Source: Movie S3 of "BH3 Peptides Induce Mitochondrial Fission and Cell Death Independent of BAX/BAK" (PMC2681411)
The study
The authors treat mouse embryonic fibroblasts (MEFs) lacking both BAX and BAK with short peptides copying the BH3 domain of BH3-only proteins, which bind pro-survival BCL-2 family proteins. They test what the peptides do to the cells and their mitochondria. The peptides carry eight D-arginines so that cells take them up.

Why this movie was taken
It is the treated case, Bax-/-/Bak-/- MEFs given the BID BH3 peptide. Companion movies show untreated Bax/Bak-null cells, untreated wild-type cells, and null cells given a mutant peptide. Mitochondria are stained with MitoTracker Red CMXRos (red). Live imaging was on a spinning disc confocal with a 100x objective at 37C. Single panel, 11 frames, with no printed clock or scale bar. The matching figure used 100 µM peptide, with pictures before treatment and at 1 min intervals after; it is not stated whether this movie has the same dose and timing, or whether its first frame precedes the peptide.

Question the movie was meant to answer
Do the shape, arrangement or movement of mitochondria differ over time in cells without BAX and BAK given the BID BH3 peptide, and if so how?

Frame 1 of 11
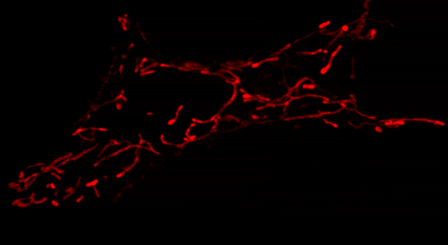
The mitochondria of this Bax/Bak-null fibroblast form an extended, partly connected network, mostly long, thin and sometimes branched tubules reaching into the cell's tapering extensions, with some short rods and dots among them. Fibroblasts normally keep such a network through a balance of fusion (mitofusins, OPA1) and fission (DRP1), while motors spread it along microtubules. The tubules aligned along the extensions fit that transport, though one frame cannot show movement. The large unstained area bordered by curving tubules is probably the nucleus. CMXRos enters mitochondria according to inner-membrane potential and then partly binds protein thiols, so the clear tubular staining shows they were polarised when loaded, but later brightness will be an imperfect gauge of potential.

BID's BH3 domain binds pro-survival BCL-2 proteins and, in normal cells, can also activate BAX and BAK, which permeabilise the outer membrane, release cytochrome c and often trigger fragmentation. With both absent, that route is closed, so any change in the network would point to another target or to a direct effect of the arginine-rich peptide on membranes. The state now is largely tubular, without general fragmentation, swelling or collapse around the nucleus. Whether peptide is already present is unknown, so the few short pieces may simply be normal variation, or tubules leaving the optical section.

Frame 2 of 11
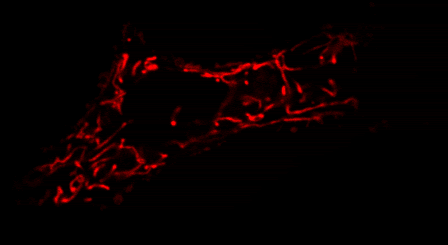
The mitochondrial network remains largely tubular and is being rearranged, while a shift of the focal plane probably hides part of it. The long tubule in the thin far process is reduced to faint traces, the tip of the opposite arm is blurred, and the tubules along the nucleus's lower and far sides have dimmed and broadened where they lie. Blurring in place, at several parts of the cell together, is better explained by mitochondria leaving the optical section than by the cell retracting its processes or motors hauling every mitochondrion inward. Real movement also occurs: a new long tubule crosses the cell between the nucleus and the far process, and others are bent or looped in new positions, as expected when motors pull mitochondria along microtubules and the tubules branch and refuse.

The mitochondrion over the nucleus now shows a bright round end and a faint tail, which could be local rounding or tilt. General fragmentation is not evident: the longest tubules are as long as before. If peptide is present, it has not yet broken the network at this stage.

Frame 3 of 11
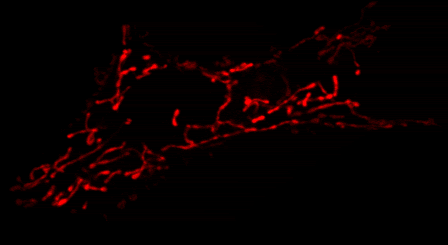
The mitochondria reach into both of the cell's extensions. A thin, beaded tubule occupies the far process and the tubule beside the nucleus is sharp again, which a return of focus explains more simply than retraction and regrowth, although some reversible transport is possible. The mitochondrion over the nucleus is now a short bent rod without its bright round end, so the apparent rounding did not last.

The network is still being rearranged locally. Between the nucleus and the far process, the tubule that crossed the cell has nearly vanished, while short, thick rods and angled tubules lie in new positions; few mitochondria can be matched to the same place, so transport is active. The long tubule along the nucleus's upper edge now appears as separate pieces. DRP1-driven fission could produce this, but so could segments leaving the optical section. Most mitochondria remain elongated, so general, sustained fragmentation or perinuclear collapse is not yet evident.

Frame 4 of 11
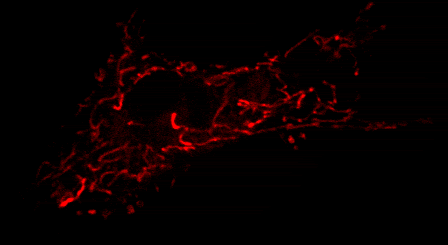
The mitochondria are still mostly tubular, but many now look thinner and more bent. Straight tubules between the nucleus and the far process have become angled or hairpin-shaped, and thick rods there are replaced by slender, kinked segments. Pulling by motors along microtubules could do this, as could a loss of tension along the tubules. The rod over the nucleus has become a longer hook that seems to meet the tubule beside it, suggesting fusion or simply overlap. In the far process the tubule is fainter and broken up.

Round mitochondria stand out along the cell's lower margin, but some were faintly present before, so new fragmentation is not established.

A grainy haze now lies between the tubules, around the nucleus and in a rounded patch beside it, where a weak signal was already present. Relative to the mitochondria, the patch is nearly three times brighter than one frame ago, and at matched brightness the image is about twice as grainy, so less light was probably collected from the mitochondria and the display raised to match. Partial depolarisation releasing unbound CMXRos would do this, but so would bleaching, changed exposure or a different focal plane. Because display brightness appears to be reset for each frame, tubules that still look bright cannot be taken as proof of retained dye.

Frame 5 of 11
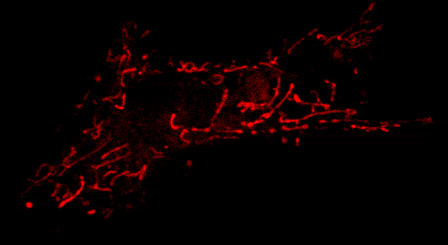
The mitochondria are still remodelling piece by piece, with tubules straightening in some places and one probably breaking up in another. Beside the rounded haze, angled and hairpin segments have given way to two long, smoothly curved tubules. This weakens my frame 4 suggestion of lost tension and fits pulling along microtubules, perhaps with end-to-end fusion. Mitochondria overall moved less over this interval than over the earlier ones, about 40% of sites now staying nearly in place.

Along the lower margin, by contrast, the long tubule leading to the far process is now rods and dots lined up on the same path. In-place division, probably by DRP1, would leave such a row, but thin connections or parts out of focus could look the same. Under the upper margin, one mitochondrion now forms a clearer ring, made by curling or by its ends joining.

The rounded patch has more than doubled in brightness relative to the mitochondria, while the haze around it has not risen with it. A bounded compartment is therefore gaining dye relative to the mitochondria, or coming into focus. Brightness is set separately for each frame, so the mitochondria's own bright look neither supports nor excludes a fall in potential. Breakup is local so far.

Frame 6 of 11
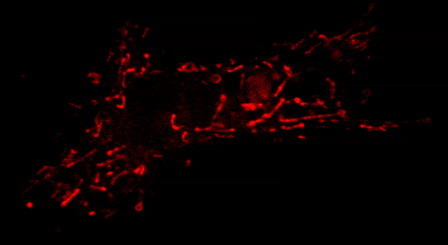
Breakup is spreading: mitochondria in several parts of the cell are now shorter. The curved tubule beside the rounded haze has become a thick clump, a separate straight rod and a short piece at the upper margin. Tubules along that margin and in the broad arm opposite the far process are also mostly short rods and dots, and the longest mitochondria have lost about a third of their length in one interval. Pieces left near the parent tubule's path fit division, probably by DRP1, outpacing fusion, although segments tilting out of focus could add gaps. Some rods in the broad arm are also shorter and thicker without an obvious partner piece, so tubules may be contracting as well as dividing. Because BAX and BAK are absent, neither can be driving this; whether the BID peptide does needs the companion movies.

Many survivors barely moved, including the hooks over the nucleus and the long tubule toward the far process. About half of the sites now hold their place, so transport is slowing as the network breaks. The upper-margin ring is more closed, and another small ring appears along the lower edge of the broad arm, suggesting curling, early swelling or tubules shortening into cup-like bodies.

The rounded patch is brighter again relative to the mitochondria but keeps its borders, and the surrounding haze has not spread. Whether mitochondria are losing dye cannot be judged from brightness set frame by frame.

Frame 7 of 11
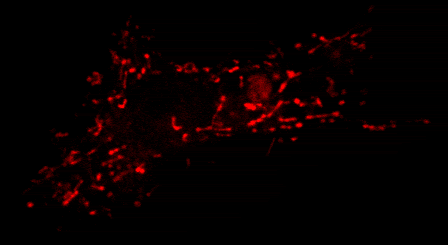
The mitochondria are dividing nearly in place. The long tubule toward the far process is now two collinear pieces with a clear gap, and the rod beneath it has become a short rod plus a bright round body. Because both daughters stay bright on the parent's path, fission explains this better than focal drift. DRP1 is the likely executor, though it is not labelled here. Remaining tubules look beaded, with thick spots joined by thin necks, which could be constrictions before further cuts or uneven swelling.

About 70% of sites have kept their positions, strengthening the case for slowed transport: fragments that neither travel nor meet have little chance to fuse again. A faint thin tubule newly seen below the lower margin shows that some movement, or a focus change, still occurs.

The ring under the upper margin beside the haze patch and the one in the broad arm are now compact dots, so lasting swelling is not shown there, while a separate ring at the nucleus's upper edge stays open. The haze patch keeps its place and borders but is again brighter relative to the mitochondria. That is compatible with dye moving from mitochondria into another compartment, though a focus change could contribute.

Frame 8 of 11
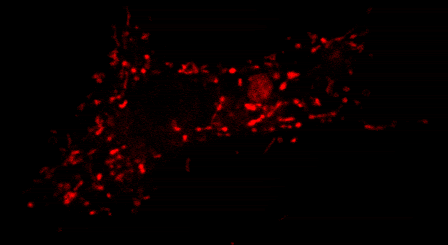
The mitochondria are now mainly shortening and rounding where they lie, with a few further splits. The branched rod beside the rounded haze patch has separated into two compact bodies and the beaded rod at the lower edge of the nucleus is reduced mostly to dots. In the broad arm, a slender rod has drawn up into a short stub at one end of its old path. The number of separate pieces hardly changes while the share that is compact rises from about 0.3 to 0.4, so shortening contributes as well as division. In other fibroblasts, uncoupled mitochondria contract from tubes into spheres without fission, even without DRP1 (PMC5762872), so part of this change need not be cutting. Over the nucleus, the hook's upright arm has faded and its curved neighbour is a compact dot; tilting out of focus could explain the fading arm.

Most bodies can be matched to the same positions, so transport is now slow throughout the cell, but faint thin tubules newly visible in the upper part of the broad arm suggest some movement or a focus change. The ring at the nucleus's upper edge stays open, by curling, local swelling or a cup shape.

The rounded patch is now about as bright as a typical mitochondrion, having gained steadily over several frames. This leaves dye loss from mitochondria possible, though this movie cannot measure it.

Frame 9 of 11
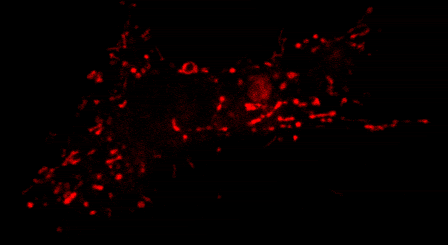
The mitochondrial population stays fragmented and is still becoming more compact, with little sign of further general division over this interval. In the broad arm, the stub left by a slender rod is now a single round body, and the neighbouring rod is short, thick and bright. Each has drawn together on its own path without leaving a chain of daughters, which fits tubules shortening into spheres rather than being cut, although refusion or a shift of the optical section could contribute. Around the haze patch and through the broad arm, nearly nine in ten sites stay in place, so long-range transport has almost stopped. The hook over the nucleus has its upright arm back, which supports tilt or focus rather than loss.

The ring at the nucleus's upper edge has become rounder, with a clear dark centre. This could be a mitochondrion curled end to end, a swollen one with stain around its rim, or one contracted into a cup; one ring does not show general swelling. Beaded mitochondria again line the far process, and a thin tubule appears above the haze patch, so some elongated mitochondria persist. The patch is slightly dimmer relative to the mitochondria than in the last frame and the surrounding haze has not spread, so dye release into the whole cytosol is not seen, but slow loss cannot be excluded.

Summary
Fibroblast mitochondria normally stay tubular because fusion balances fission, while motors move them along microtubules. In this BAX/BAK-null cell they began as long, partly branched tubules reaching into both extensions (frame 1), and through frames 2–4 they bent and changed position, still mostly tubular; frame 2's apparent loss from the tips was probably focus. By frame 5 one long tubule along the lower margin had become a row of rods and dots, and in frame 6 breakup spread through the cell. Early pieces lay on the parent tubule's path, which fits fission, probably by DRP1. From frame 7 the number of pieces stayed near 100 while the compact share rose from about 0.3 to 0.6 by frame 11, and single rods could be followed drawing up into one round body. That fits tubules shortening into spheres, which uncoupled fibroblast mitochondria do without fission or DRP1 (PMC5762872). Fragments stayed spread through the cell, with no perinuclear collapse. At the figure's 1 min intervals this would span about 10 min, but the movie's timing is not given.

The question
Yes, in this cell mitochondrial shape and movement both change. Tubules (frames 1–4) become rods and dots (5–8) and then mostly round bodies (9–11). Only about a tenth of sites kept their place between frames 2 and 4, half between 5 and 6, and nine tenths from frame 8 on. Overall distribution changes little: connections are lost, but mitochondria still occupy both extensions. Because the cell lacks BAX and BAK, neither is needed for this.

The companion movies support a peptide effect without proving it. The untreated null cell keeps tubules that move throughout. The cell given mutant peptide keeps long tubules to the end and moves until its last interval, when it too is nearly still. Imaging alone or a shared carrier therefore looks unlikely to explain the rounding, but each condition is one cell, light dose may differ, and peptide timing is unknown.

Brightness cannot settle potential: display appears to be reset for each frame, and CMXRos binds covalently to thiols and so can outlast potential (PMC11083894). Grain at matched brightness doubles at frame 4, so dye loss, bleaching or a changed exposure all remain possible.

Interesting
1. Mitochondria lose mobility as they break up (frames 4–8), and are almost still once rounded. Motors may detach, ATP may fall, or microtubules may be altered; immobile pieces would also meet and refuse less often. I am confident of the slowing, not of its cause. Depolarisation could explain both rounding and arrest. Test with a reversible potential dye, an ATP sensor and labelled microtubules, with and without DRP1.

2. A rounded, diffusely stained body beside the nucleus is faint from the first frames, clear by 5, and rises from about a tenth of typical mitochondrial brightness (frames 1–3) to equal or above it (8–11). It could be a membrane compartment such as the Golgi area or an endocytic vacuole, a micronucleus or nuclear lobe binding freed dye, or out-of-focus material. The mutant-peptide cell has a looser juxtanuclear haze, so haze alone is not specific. Its relative gain is clear, its identity unknown. Test with DNA, Golgi, lysosome and fluid-uptake markers, and z-stacks.

3. One mitochondrion at the nucleus's upper edge forms a ring from about frame 4 to the end, round and open in frames 9–11. It may be curled, swollen or cup-shaped; in uncoupled cells most such rings had no true hole (PMC5762872). Test with matrix and outer-membrane markers, then volume electron microscopy.

